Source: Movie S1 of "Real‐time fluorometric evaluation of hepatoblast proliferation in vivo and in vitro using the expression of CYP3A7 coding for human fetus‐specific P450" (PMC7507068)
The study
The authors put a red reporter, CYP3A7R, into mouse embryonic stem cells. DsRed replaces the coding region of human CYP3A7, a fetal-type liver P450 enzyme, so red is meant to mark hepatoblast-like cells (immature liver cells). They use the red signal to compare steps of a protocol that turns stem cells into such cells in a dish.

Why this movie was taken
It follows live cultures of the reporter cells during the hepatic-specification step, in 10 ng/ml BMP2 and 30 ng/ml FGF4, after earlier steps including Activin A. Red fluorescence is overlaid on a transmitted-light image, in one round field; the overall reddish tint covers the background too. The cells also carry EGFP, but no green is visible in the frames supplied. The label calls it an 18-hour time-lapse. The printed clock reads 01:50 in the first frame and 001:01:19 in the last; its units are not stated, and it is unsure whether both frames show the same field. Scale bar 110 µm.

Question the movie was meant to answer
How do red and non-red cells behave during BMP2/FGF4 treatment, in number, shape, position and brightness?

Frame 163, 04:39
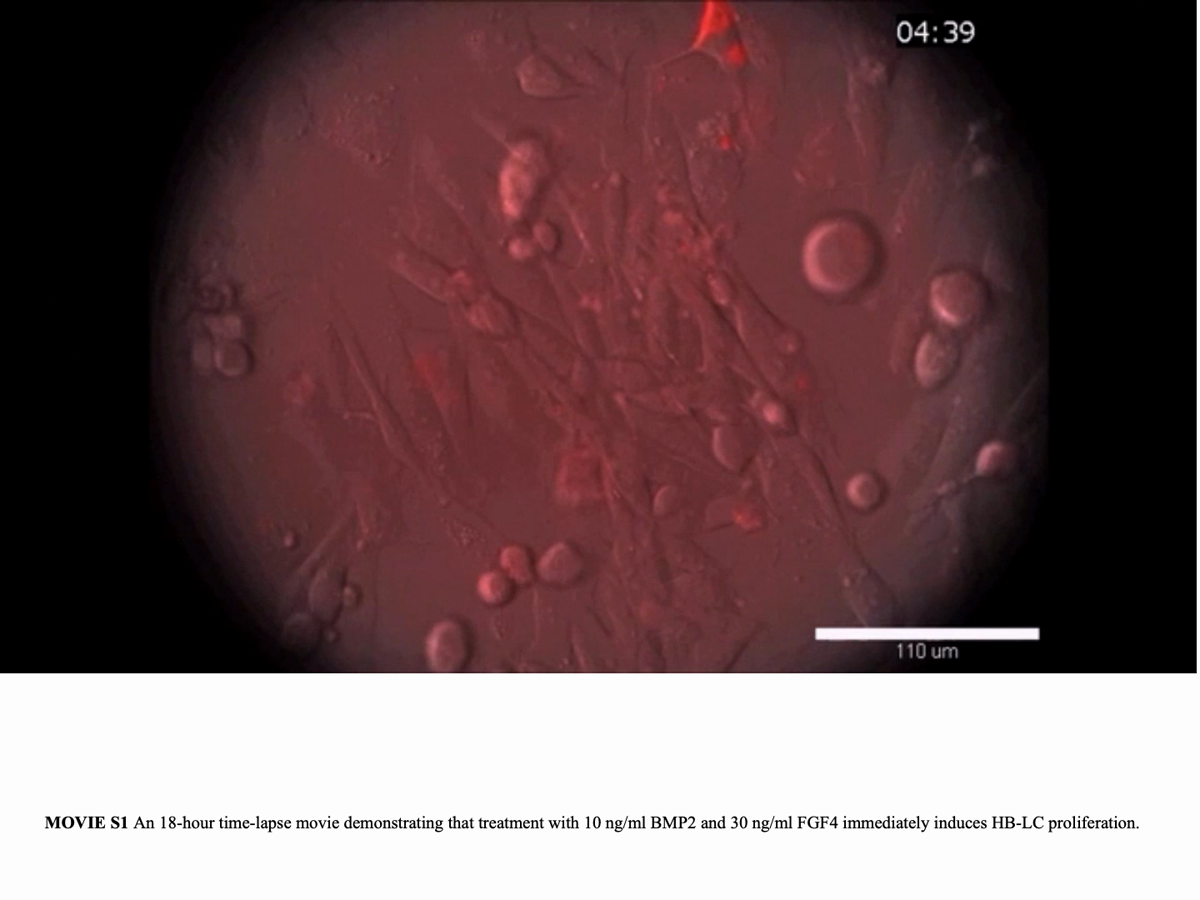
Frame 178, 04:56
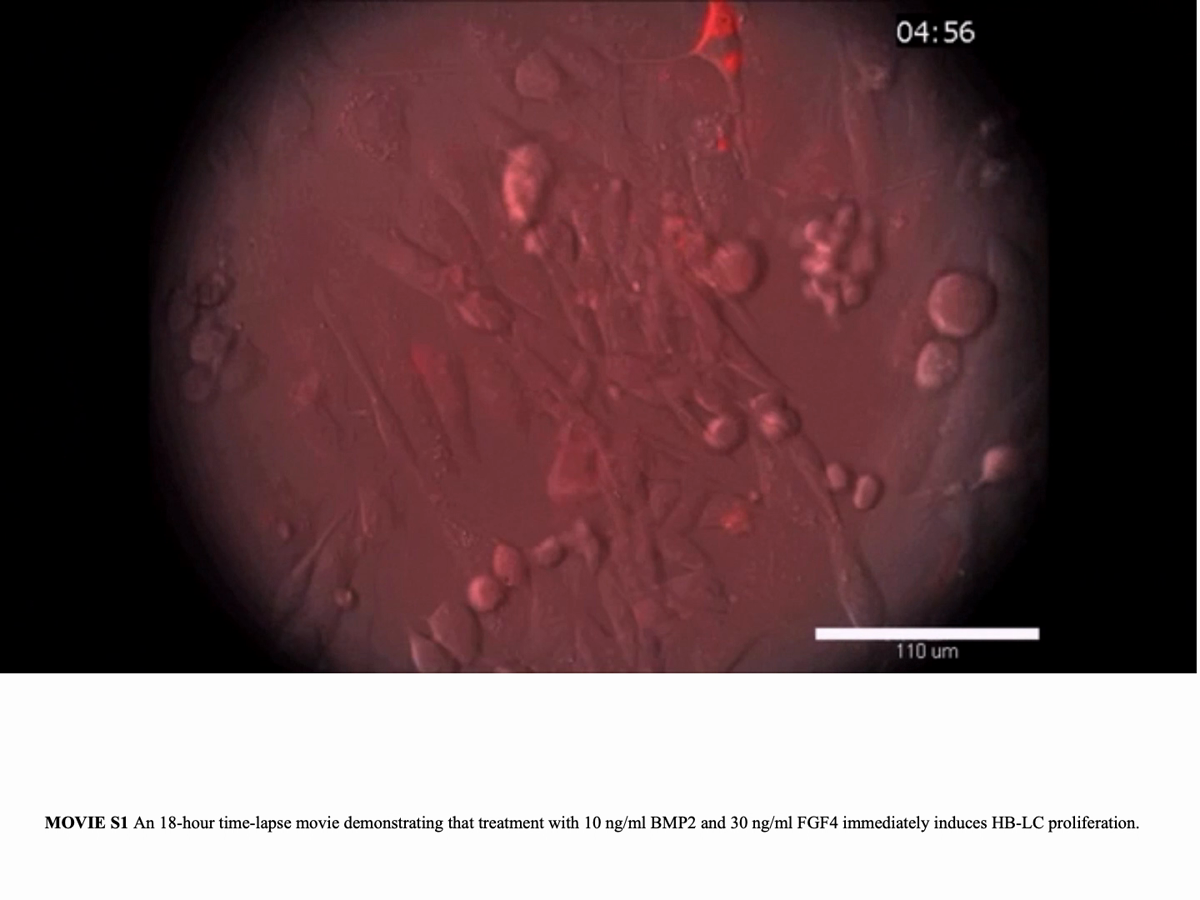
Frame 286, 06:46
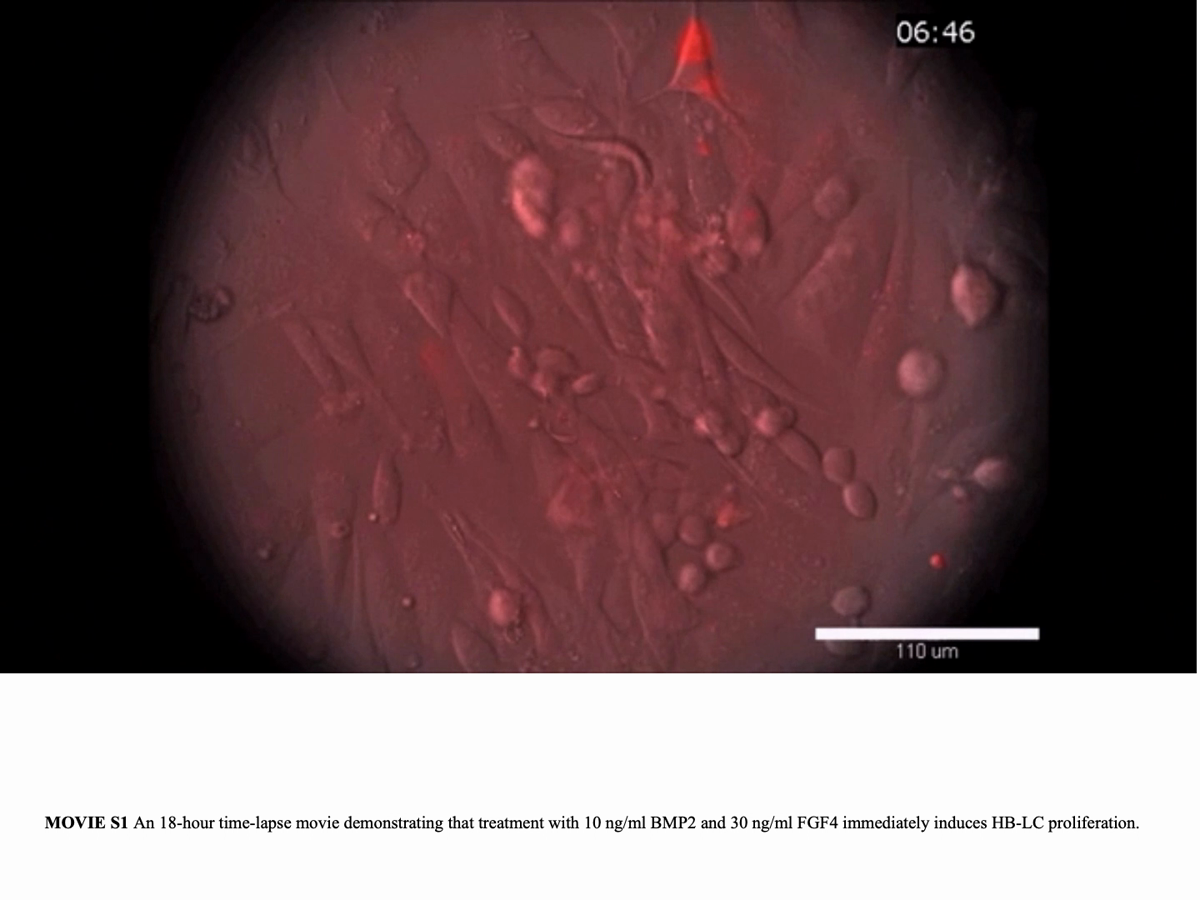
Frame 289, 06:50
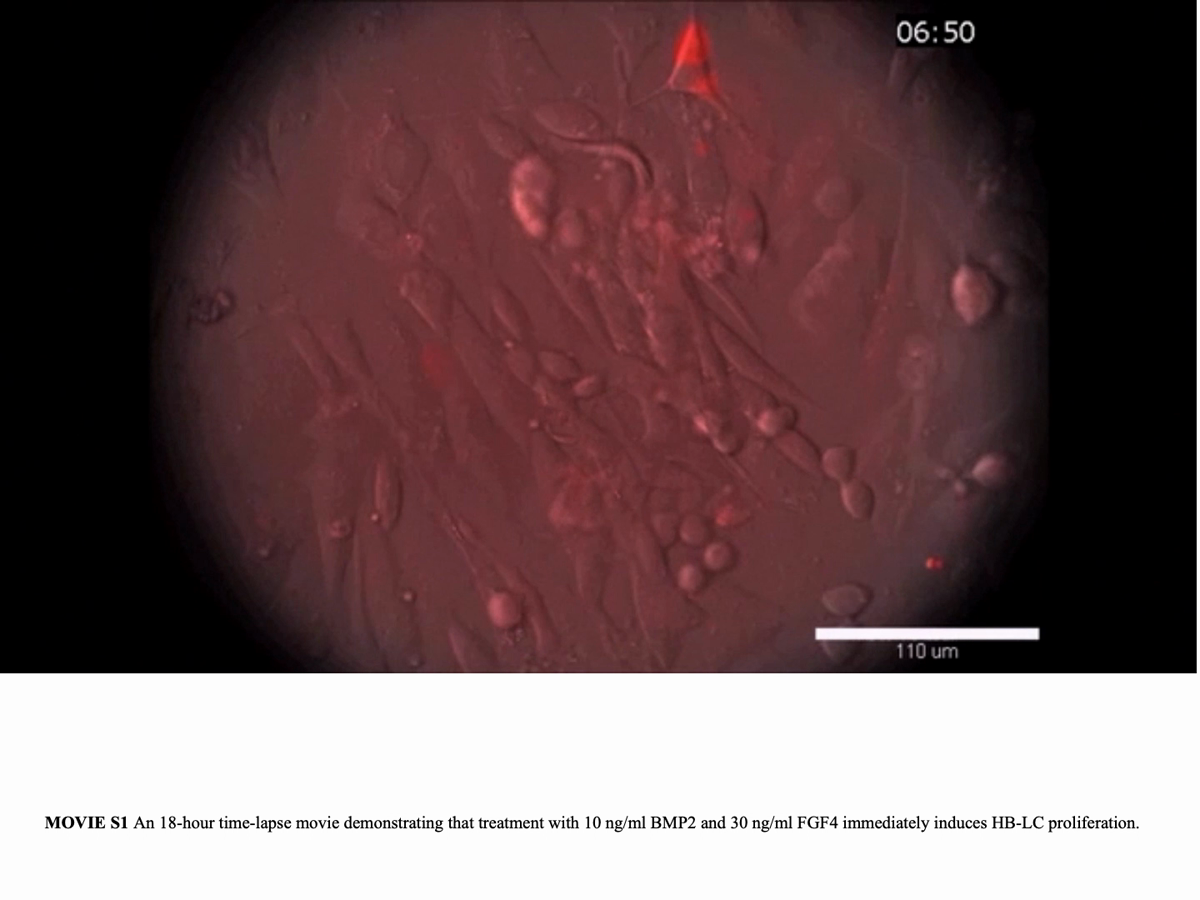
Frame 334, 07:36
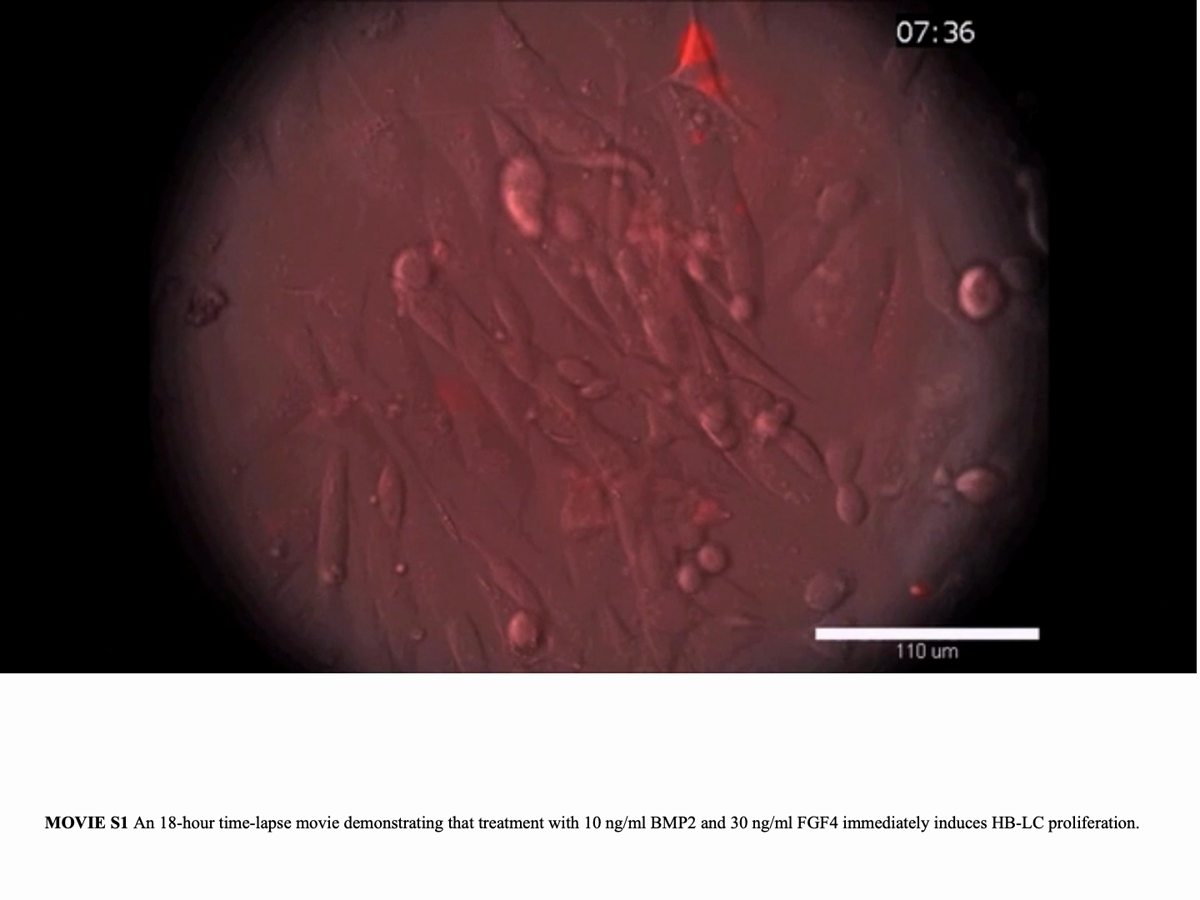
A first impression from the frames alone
The first wave of rounding and division may come too early to reflect growth-factor-driven cell-cycle entry. Seen: few round cells at 02:15-02:28, then many rounded cells and several divisions between about 03:06 and 06:46, with a quieter spell afterwards. Known: a cell stimulated in G1 must still pass S and G2, which normally takes many hours. Inference: if the clock starts near factor addition, cells dividing by 04:30 were probably already in S or G2, so they would be finishing an earlier cycle. A transient burst could instead reflect recovery from a medium change, or release from a mild G2 delay. This challenges the caption's 'immediately induces proliferation'. The addition time is not given.

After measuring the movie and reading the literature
Early division burst likely finishes earlier cell cycles
In the one field filmed, 15 of 26 divisions found fell between about 3 and 7 hours on the clock, which is early for resting cells newly pushed into the cycle, but no control or cell-cycle marker tests whether the growth factors caused them.

No control well, cell-cycle marker or stated addition time exists for this movie, so the cause of the early divisions is untested. What can be tested is when they happen.

In this single field, flat cells rounded up and divided early. The picture is soft only in the first ten frames and the clock runs evenly, with a new image about every four minutes. Large round profiles rise from three or four at 2:15-2:30 to eleven or twelve at 4:00-5:30, then fall to about five at 7:00; small round cells do not fall. From 111 shuffled tracks scored without times I found 23 divisions, 13 of them at 3.2-5.8 h. Rechecking by eye added three, at about 5.9, 6.6 and 15.1 h. So 15 of 26 fall at 3.2-6.6 h, against three in the next three hours. The first reader's observation holds.

How far the wave stands out is less certain. Clustering is strong for the whole movie (p=0.0002) and modest within the first 12 h (p=0.023), but absent outside the central clump within 12 h (p=0.64) and for large cells alone (p=0.30). Divisions hidden later in the clump may exaggerate the decline.

The timing argument is reasonable. Fig 5H, from this movie, labels the clock as hours of BMP2/FGF4. Rounding then begins within 2.7 h. With a 16 h cycle in undifferentiated mouse ESCs, and S-G2 starting about 8.5 h after growth factor in synchronised breast cells, the early dividers were probably past G1 already. Both figures come from other cells, so this stays an inference. A medium-change or handling effect is possible, but the known feeding effect in mouse ESCs acts at G1/S and usually takes 6-8 h. The factors could also act in G2. Ordinary cycling with later undercounting is a serious rival for the bunching.

The paper says BMP2 initiated the mitotic proliferation of red cells and cites this movie, without a count, a factor-free movie or a zero dose. Fig S1 and the tables add nothing on this. Among 13 early dividers measured, one is plainly red and two moderately so, though the measure is weak. A BMP2 effect over days is not contradicted.

The nearest result I opened is that human ESCs dividing soon after plating were mainly already in G2. What is left as new is the timing and count in this one field: an ordinary caution about a caption, not a new phenomenon.

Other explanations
1. BMP2/FGF4 speeds S/G2 cells into mitosis: 10-15% as main cause. For: ERK/PI3K can promote G2/M. Against: no factor-free control.
2. Medium change or handling holds and then releases cells in G2: about 25% as cause of bunching, compatible with the best explanation. For: no scored division before 3.2 h; focus still settling at the start. Against: only about 1.3 h is in view before that; the known feeding effect in mouse ESCs is G1-to-S, usually 6-8 h from nadir to peak, too slow.
3. No real synchrony: ordinary cycling plus later undercounting in the clump and chance: about 35% for the bunching. For: outside-clump first-12-h p=0.64, large cells p=0.30, and three divisions missed by the detector. Against: whole field p=0.023 within 12 h; large round profiles rise from 3-4 to 11-12 and fall to 5.
4. Later divisions reduced by light damage or crowding: possible contributor, untested. For: cells that round and shrivel without dividing, e.g. at 13.3-14.2 h; light is known to disturb mitosis (abstract only). Against: divisions at 24.9 h.
5. Factors added many hours before clock zero: 10-15%. For: Methods give no time. Against: Fig 5H labels.
6. Focus or detector artefact: <5% for the existence of the early divisions.

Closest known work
Nearest: PMC4110749 (opened): after plating, dividing human ESCs came mainly from G2 cells, median time to first division 8 h. Same: early dividers were already late in the cycle. Differs: replating, human cells, phase actually measured. PMC8915856 (opened): feeding returns FUCCI mouse ESCs from G1 to S-G2-M; differs: G1/S, usually 6-8 h, undifferentiated cells. PMC9613772 (opened): division timing after growth factors in synchronised MCF10A. PMC8699227 (opened): review. PMC4320234 (opened): 16 h mouse ESC cycle. PMC11554142 (opened): CYP3A7-DsRed HepaRG time-lapse, red cells arise from non-red cells; no BMP2/FGF4 wave. PMC8242012 (opened): osmotic stress slows the cycle reversibly. What is left as new: only the count and timing of divisions in this one field of BMP2/FGF4-treated cells.

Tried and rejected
Brightness steps as the cause of the wave: they are display or illumination shifts. Count of all round cells as a mitotic measure: it plateaus because small round daughters persist. Raw track starts: many are teardrop cells or debris. My first statement that no division occurred at 5.8-7.8 h: wrong, two were missed. A burst proven for every subset: rejected, two subset tests fail. Red identity: local red excess of the 23 dividers was -0.9 to 22.7 (median about 4) against 31-91 for the bright red cell and a 95th percentile of 2.4-5 at random points; of 13 early dividers one (17.4) is plainly red and two (11.8, 12.2) moderate, while a late divider reaches 22.7. Cell thickness and display make this weak; about half exceed the random-point range, so they cannot be called red-negative.

